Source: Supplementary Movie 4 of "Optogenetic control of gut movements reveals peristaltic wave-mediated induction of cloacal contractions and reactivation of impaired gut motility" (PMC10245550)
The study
The authors express a light-gated cation channel, the channelrhodopsin-2 variant D156C fused to mCherry, in the muscle layer of the chicken embryo hindgut and cloaca by in ovo electroporation. They use blue light to study gut movements and how hindgut and cloaca relate to each other.

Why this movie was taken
To stimulate the cloaca locally while it is still attached to the hindgut. The gut was dissected from a 12-day embryo, pinned in warm medium and filmed from outside; the grey image shows tissue shape and movement, not a reporter of activity. The hindgut is the tube on the left; the wider part on the right includes the cloaca (not labelled in the frames). The white outline marks the optical fibre aimed at the cloaca. Blue light (470 nm) was given as 2 s trains of 20 ms pulses at 5 Hz, once a minute. Single panel, during irradiation only, acquired at 2 frames per second; the printed clock (min:sec) runs from 00:00 to 01:36. No scale bar is visible in the frames supplied.

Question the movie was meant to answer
Does focal light on the cloaca change movement in the cloaca or in the attached hindgut, and if so when and where?

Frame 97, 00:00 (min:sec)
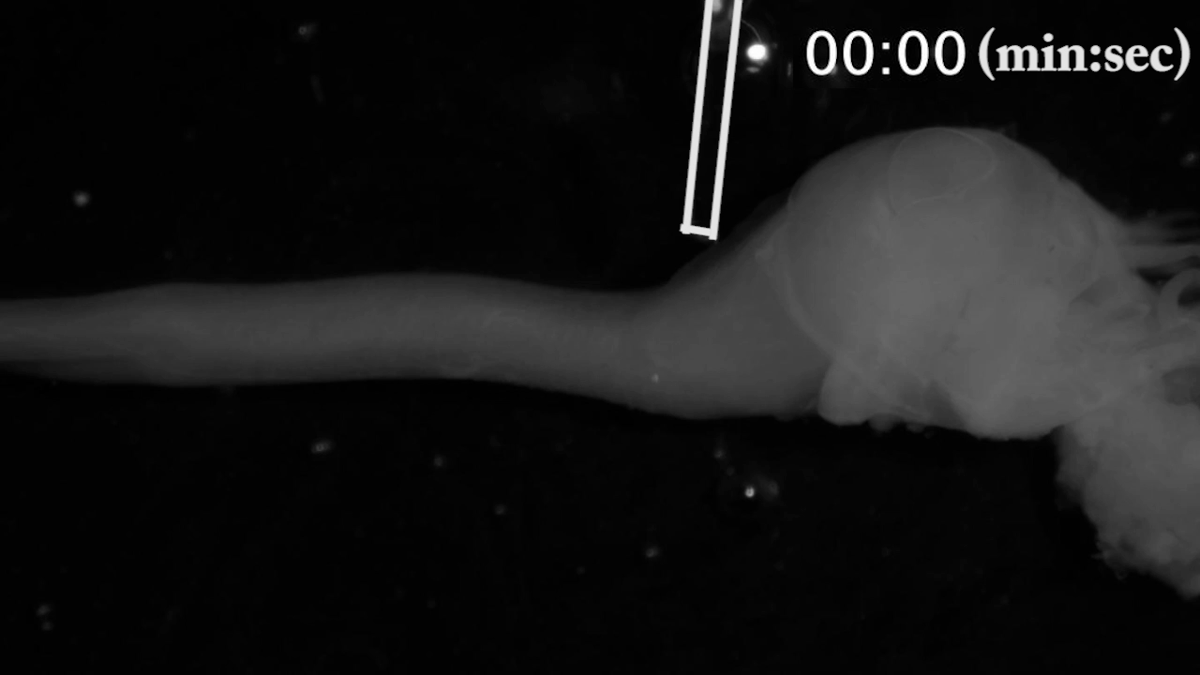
The chick hindgut at this age is a muscular tube opening into the cloaca, the shared outlet of the gut and urogenital tracts, which lies within the wider end of this preparation. Circular smooth muscle narrows the tube, and peristalsis results when a ring of contraction passes along it. Work on embryonic chick gut indicates that early waves are largely myogenic: calcium entry through voltage-gated channels drives contraction, and electrical coupling helps spread it. Interstitial cells of Cajal and enteric neurons contribute increasingly as they mature, so at day 12 the share of each is uncertain.

In muscle cells carrying the channelrhodopsin, blue light should let cations in and depolarise the membrane. The D156C variant closes very slowly, so brief pulses can leave a prolonged depolarisation. Aiming the fibre at the cloacal end asks whether local excitation makes the cloaca contract, and whether the attached hindgut responds by conduction, nerve signalling or mechanical pull. Spontaneous waves must be told apart from evoked ones.

For now the hindgut looks relaxed: its outline is smooth, with gentle bends, gradual changes in width and no sharp constriction ring. The cloacal region is rounded, without an obvious indentation. One frame cannot exclude a slow or shallow contraction, nor show which cells express the channel.

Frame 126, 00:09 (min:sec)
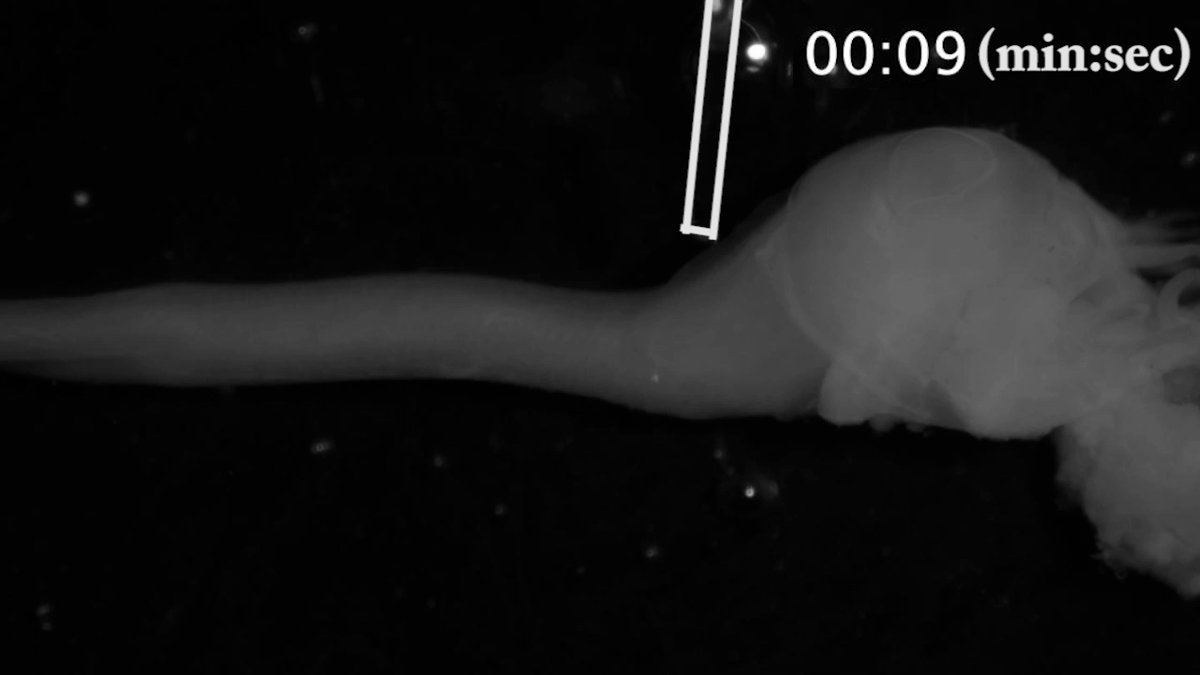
The cloaca and hindgut stay at rest over these nine seconds. The hindgut keeps its width and gentle bends, and no constriction ring forms or travels along it. The cloacal dome, the neck joining it to the hindgut, and the cleft beside the small lobe on its underside all hold their shape and position, so there is no sign even of weak tone building in the wall.

Nothing in these frames marks a light train, so the muscle has probably not been stimulated yet, and the quiet says nothing about whether the cloaca can respond. For now the interval serves as a baseline with no spontaneous wave. In other day-12 chick guts the hindgut sends waves toward the cloaca, and the cloaca contracts on its own about once every two minutes, usually as such a wave arrives (PMC8874353). A contraction here with no incoming wave would therefore look different from the spontaneous kind.

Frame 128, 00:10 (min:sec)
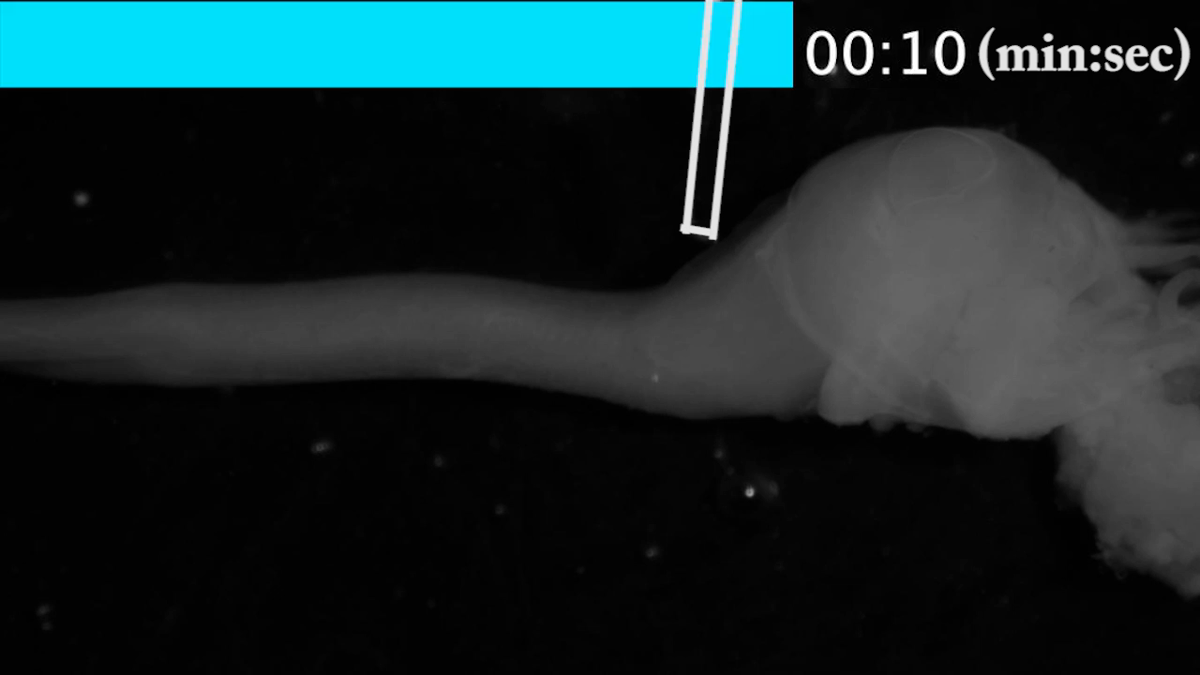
The light train now appears to be starting, so the cloacal muscle is probably being depolarised, but neither it nor the hindgut has moved yet. A solid bar has come on across the top of the frame, most likely marking irradiation. If so, the quiet first ten seconds were an unstimulated baseline rather than a failure to respond. The cloacal dome, its junction with the hindgut and the tube's width are all unchanged.

A lag is expected. Channelrhodopsin opens within milliseconds, and because D156C closes so slowly, successive pulses should add up to a sustained depolarisation. In smooth muscle generally, calcium must then enter, bind calmodulin and activate myosin light-chain kinase before myosin pulls, which takes from a fraction of a second to seconds. With no wave under way at onset, the timing and site of the first movement will be informative.

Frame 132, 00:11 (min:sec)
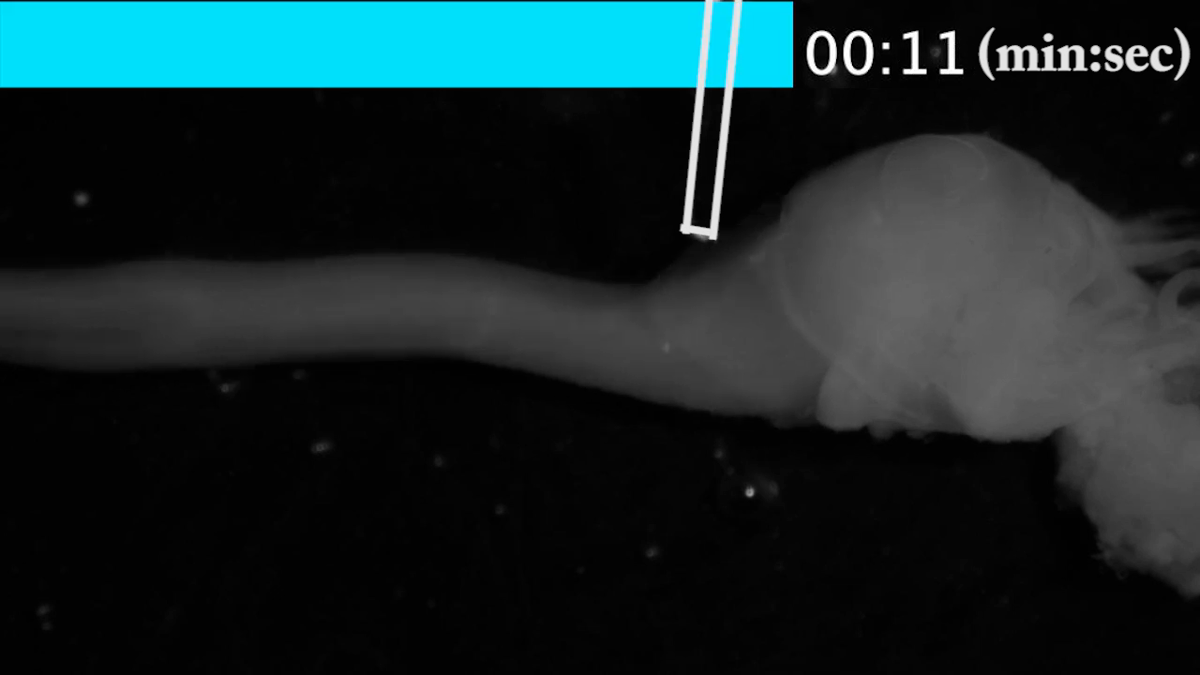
The cloaca has begun to contract about a second after light onset, and it is moving the attached hindgut. The dome becomes lower and more angular, and a shallow dent appears where its wall meets the sloping neck beneath the fibre. A pale spot on the neck shifts toward the cloaca and upward, while the whole visible hindgut lifts together. The onset is abrupt: there was almost no movement just after the light began, then a clear change within about half a second.

This lag fits depolarisation followed by calcium entry and myosin activation in the cloacal muscle. In other day-12 guts, spontaneous cloacal contractions usually follow a hindgut wave reaching the cloaca (PMC8874353). No such wave came first here, which favours the light, although one event cannot exclude coincidence.

The hindgut shows no constriction ring, and its middle keeps nearly the same width, so its displacement is probably mostly passive, from cloacal shortening pulling on the tube. Its far end looks wider, but the main strand there keeps its width; the extra width all comes from a second strand beside it, across a dark line, which is suddenly more exposed. The tube is therefore probably rolling as it lifts, not swelling. The second strand may be a caecum, since the caeca join the gut at the hindgut's oral end. Active longitudinal shortening of the hindgut remains possible.

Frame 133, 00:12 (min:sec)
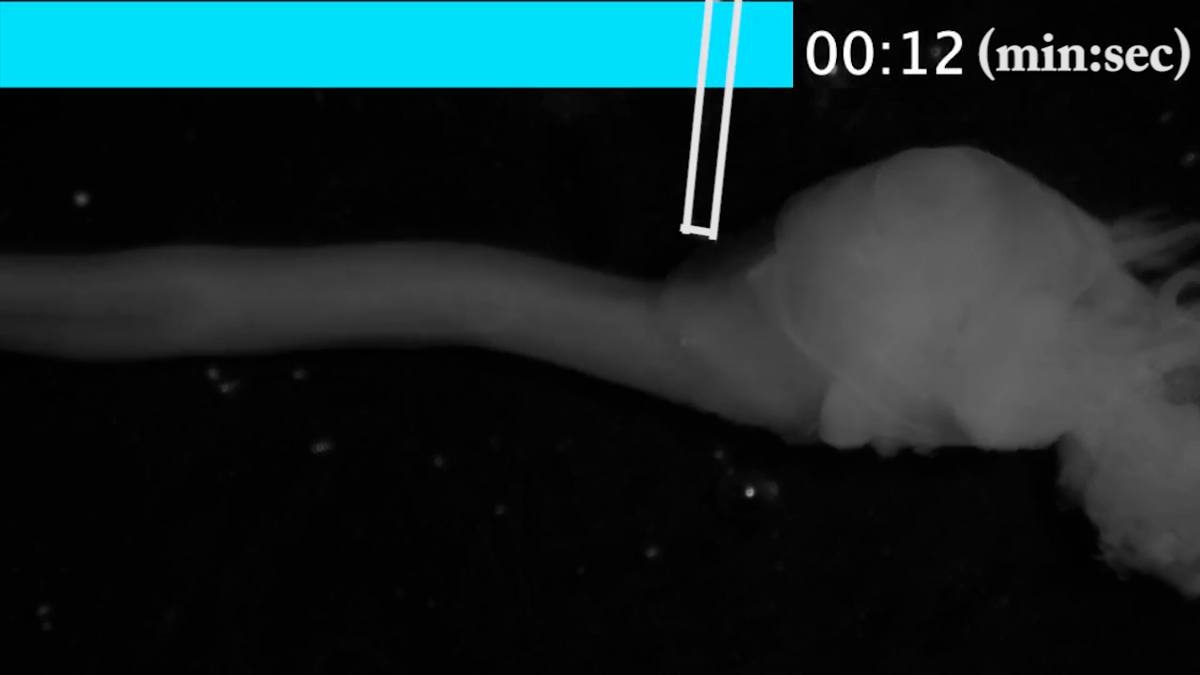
The cloacal contraction is deepening while the light is still on, and it is strongest in the neck joining dome to hindgut, just below the fibre. The pale spot on the neck moves closer to the dome's edge, so the wall between them is shortening, and a crease now marks where the tube meets the neck. This fits muscle near the fibre pulling lengthwise, although oblique or circular fibres may also contribute.

The dome's shoulders become steeper and more angular, but its underside and small lobe sink along with its top. Some of the lowering I earlier read as a change of shape is therefore probably the cloaca tilting or shifting as a whole.

The hindgut rises further and bends more steeply into the neck, yet keeps nearly the same width and forms no constriction ring. That still favours passive traction over a conducted peristaltic wave, although nerve or electrical signals could reach the hindgut without producing visible narrowing yet.

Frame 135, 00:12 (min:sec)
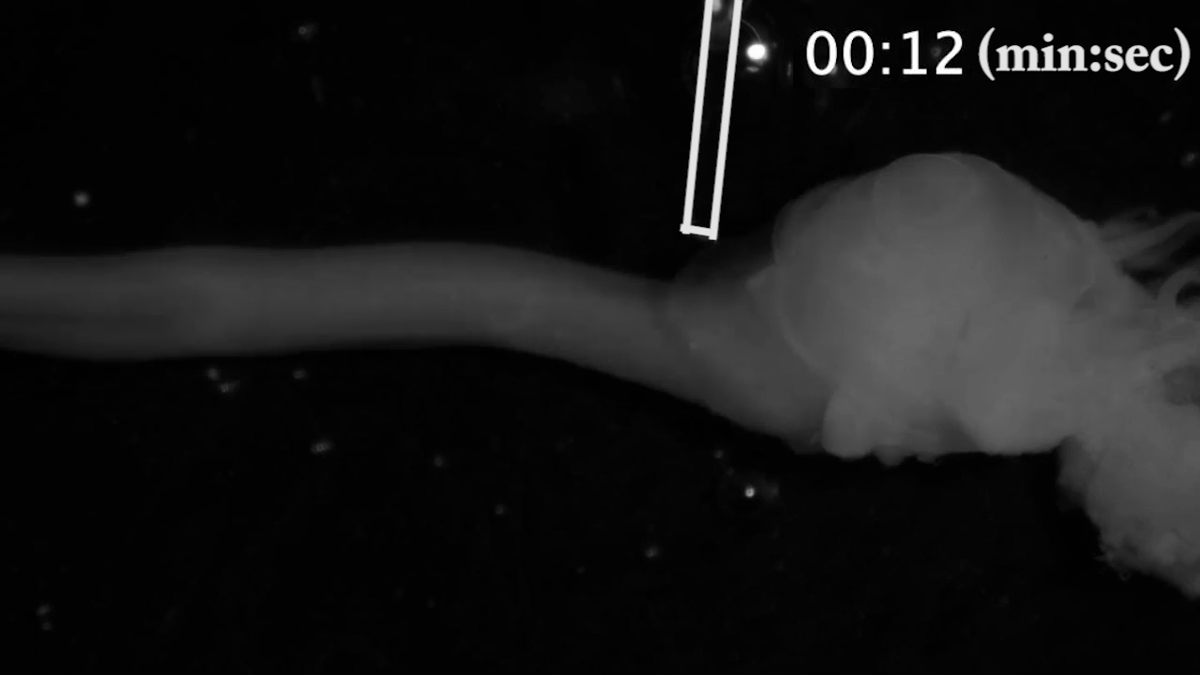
The light train has apparently just ended, since the irradiation bar is gone, but the cloaca keeps contracting. The neck below the fibre shortens further: its pale spot and the crease at the hindgut junction move closer to the dome, whose near edge barely shifts. In projection, the fibre-facing side of the neck is now only about half its resting length, while the opposite side has shortened by less than a tenth. That lopsided pull, strongest nearest the light, explains why the hindgut is lifted and bent as well as drawn in. The dome's top and underside again sink together, so part of its motion is still tilt or displacement.

Outlasting the light fits D156C, whose slow closing should keep the muscle depolarised. Calcium and active myosin would also decay slowly, so persistence alone cannot show that channels remain open.

The hindgut's far stretch and the end of the dark line along it both slide toward the cloaca against stationary debris. The main strand there keeps its width, so no muscle ring is opening or closing it. The tube is probably being pulled along its length by the cloaca; its own longitudinal muscle could contribute, but no peristaltic ring has appeared.

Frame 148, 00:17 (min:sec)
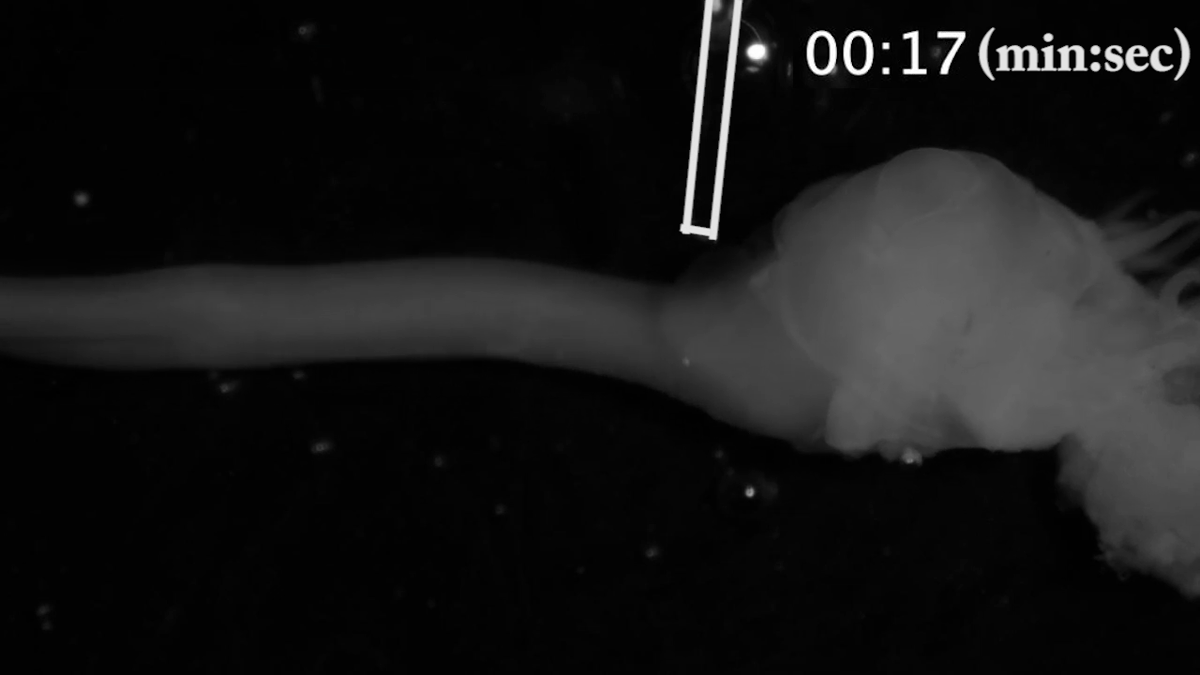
The neck of the cloaca reaches its shortest at about 00:13, holds there for roughly two seconds, and then slowly lengthens again. Its pale spot moves back toward the hindgut and sinks, and the hindgut sinks too, slowly at first and faster in the last two seconds. This plateau and gradual reversal, far slower than the abrupt onset, are expected if D156C channels close gradually and myosin must then be switched off as calcium is cleared.

The cloaca has not simply returned to rest. The dome rises slightly, its top keeps narrowing and its far shoulder steepens, while small lobes beneath it draw upward. Part of its wall is probably still contracting or reshaping as the neck yields, though tilt contributes.

The hindgut's middle keeps almost its full width, and the crease at the neck junction, where the tube is pinched by only about a tenth, stays where it formed instead of travelling. The far stretch becomes narrower because the second strand beside it is rolling back out of view; the main strand keeps its width, so circular muscle is not contracting there. No travelling wave is visible.

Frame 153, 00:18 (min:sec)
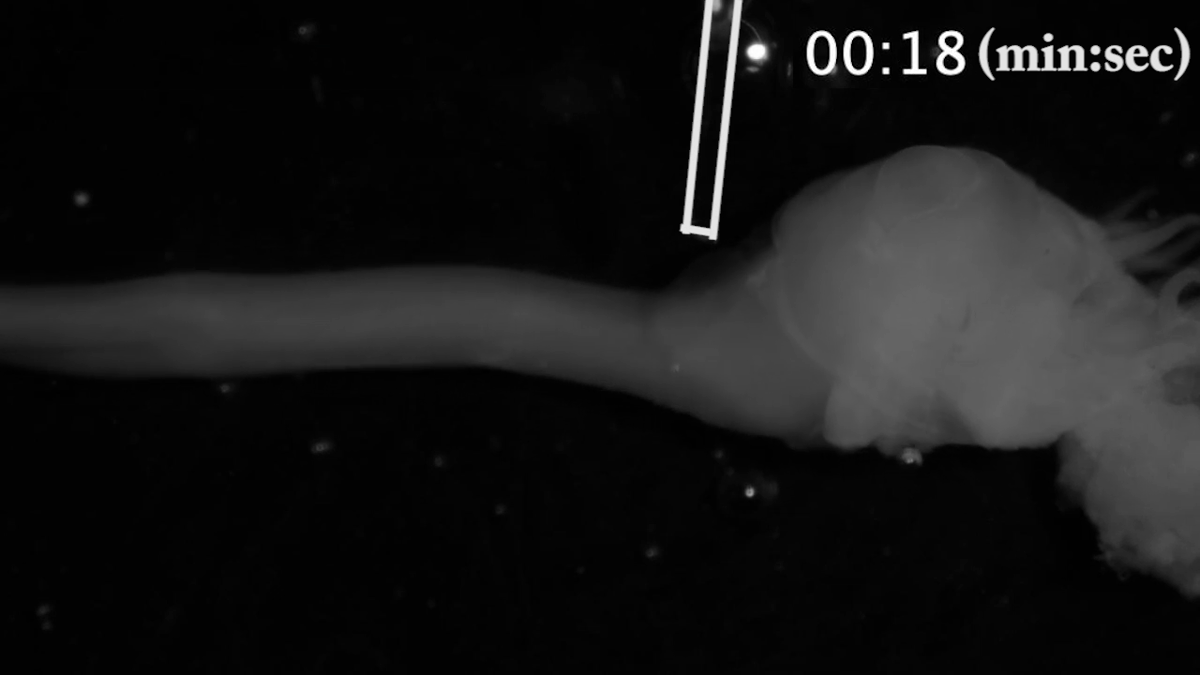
The cloacal neck continues to relax, and the hindgut is returning as its pull eases. The neck's pale spot and the crease at the hindgut junction move steadily away from the dome and downward, while the dome's near edge stays almost fixed, so the wall between them is lengthening. This gradual yielding, several seconds after the light, fits falling calcium and declining myosin activity, with elastic recoil of the stretched tube probably helping.

The hindgut's upper and lower edges now sink by similar amounts, leaving its width nearly unchanged. Its far stretch slides away from the cloaca, and the end of the dark line along it retreats toward the edge of view while the main strand keeps its width. This again points to passive return and unrolling, although weak muscle activity remains possible. No peristaltic ring is visible.

The dome's top still rises very slightly, so the cloaca is probably still tilting back or reshaping.

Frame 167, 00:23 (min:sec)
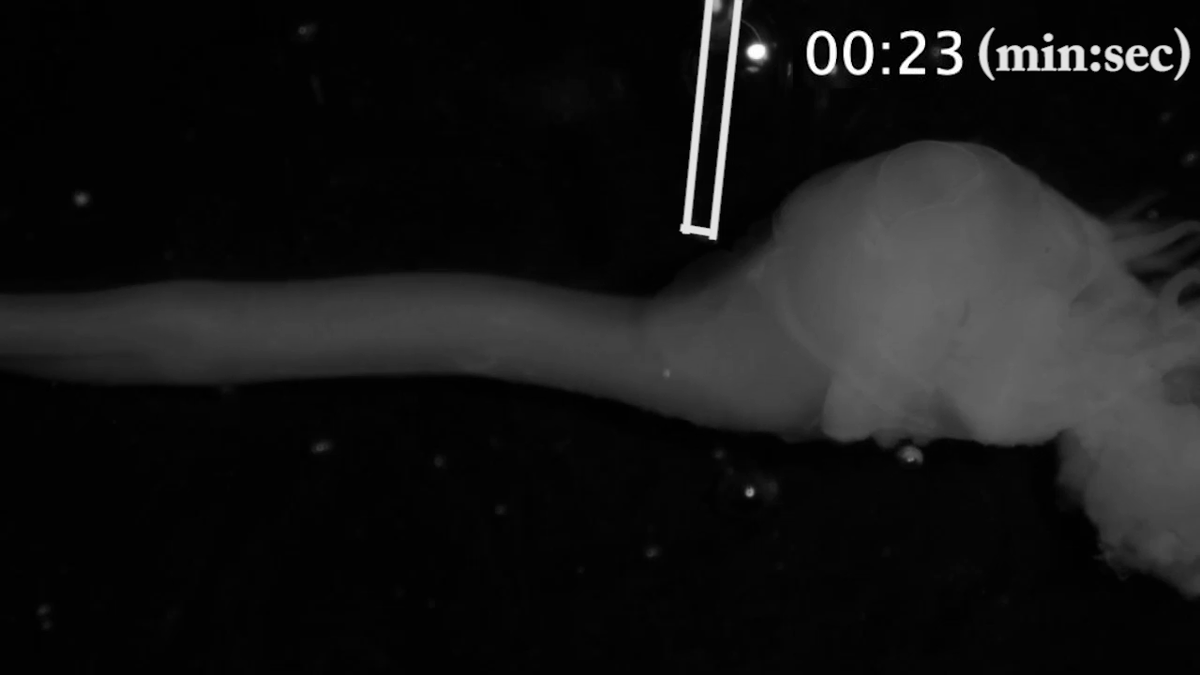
The cloacal neck is completing most of its relaxation, and the recovery is slowing. Its pale spot and the crease at the hindgut junction keep moving away from the dome and downward, mostly in the first three seconds, then barely at all. Slowing like this fits the last active myosin switching off while the elastic wall settles toward a new balance, although slow residual tone from D156C channels that have not yet closed could also delay the end.

The hindgut sinks on the same schedule, its upper and lower edges together, so its width hardly changes. This strengthens the case for passive return as the neck's pull fades. No constriction ring has formed in the visible tube about eleven seconds after the light ended, so there is no sign yet of an evoked peristaltic wave, though a later response remains possible.

The dome's top and underside both rise slightly, so the cloaca is mainly tilting or shifting back as a whole rather than contracting anew.

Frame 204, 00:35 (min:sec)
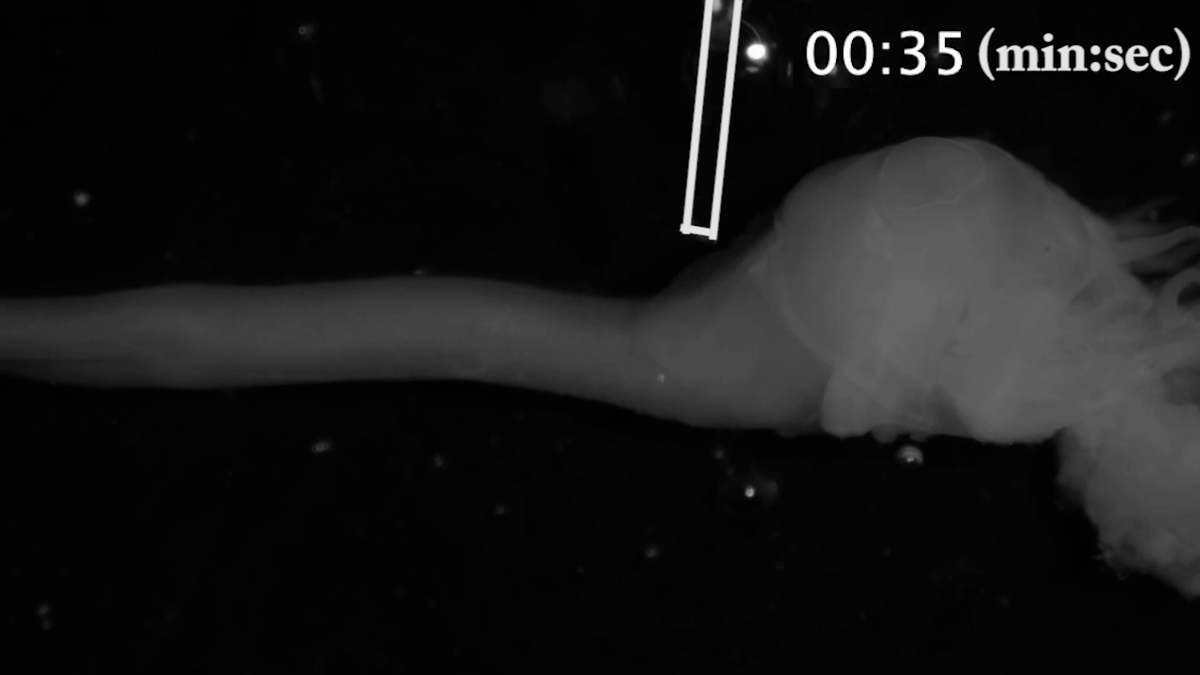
The cloaca and hindgut are drifting slowly through the tail of recovery, with no new contraction. The neck's pale spot moves only slightly farther from the dome and downward over twelve seconds, and the hindgut sinks a little with it, enough to uncover a stationary speck along its upper edge. The dome rises very slightly while keeping its shape, and its surface folds look a little clearer, perhaps because it has tilted.

Such slow creep fits residual tone fading and the elastic wall settling. D156C channels can stay open long after light, so some depolarisation may remain. If it does, it is no longer enough to keep the neck visibly shortened; calcium channels may have inactivated or potassium currents may oppose it, but shape alone cannot tell.

The hindgut still shows no constriction ring about 23 seconds after the light ended. The first train therefore produced a local cloacal contraction that pulled on the hindgut, without a visible evoked peristaltic wave so far. The next train will test whether the cloacal response repeats.

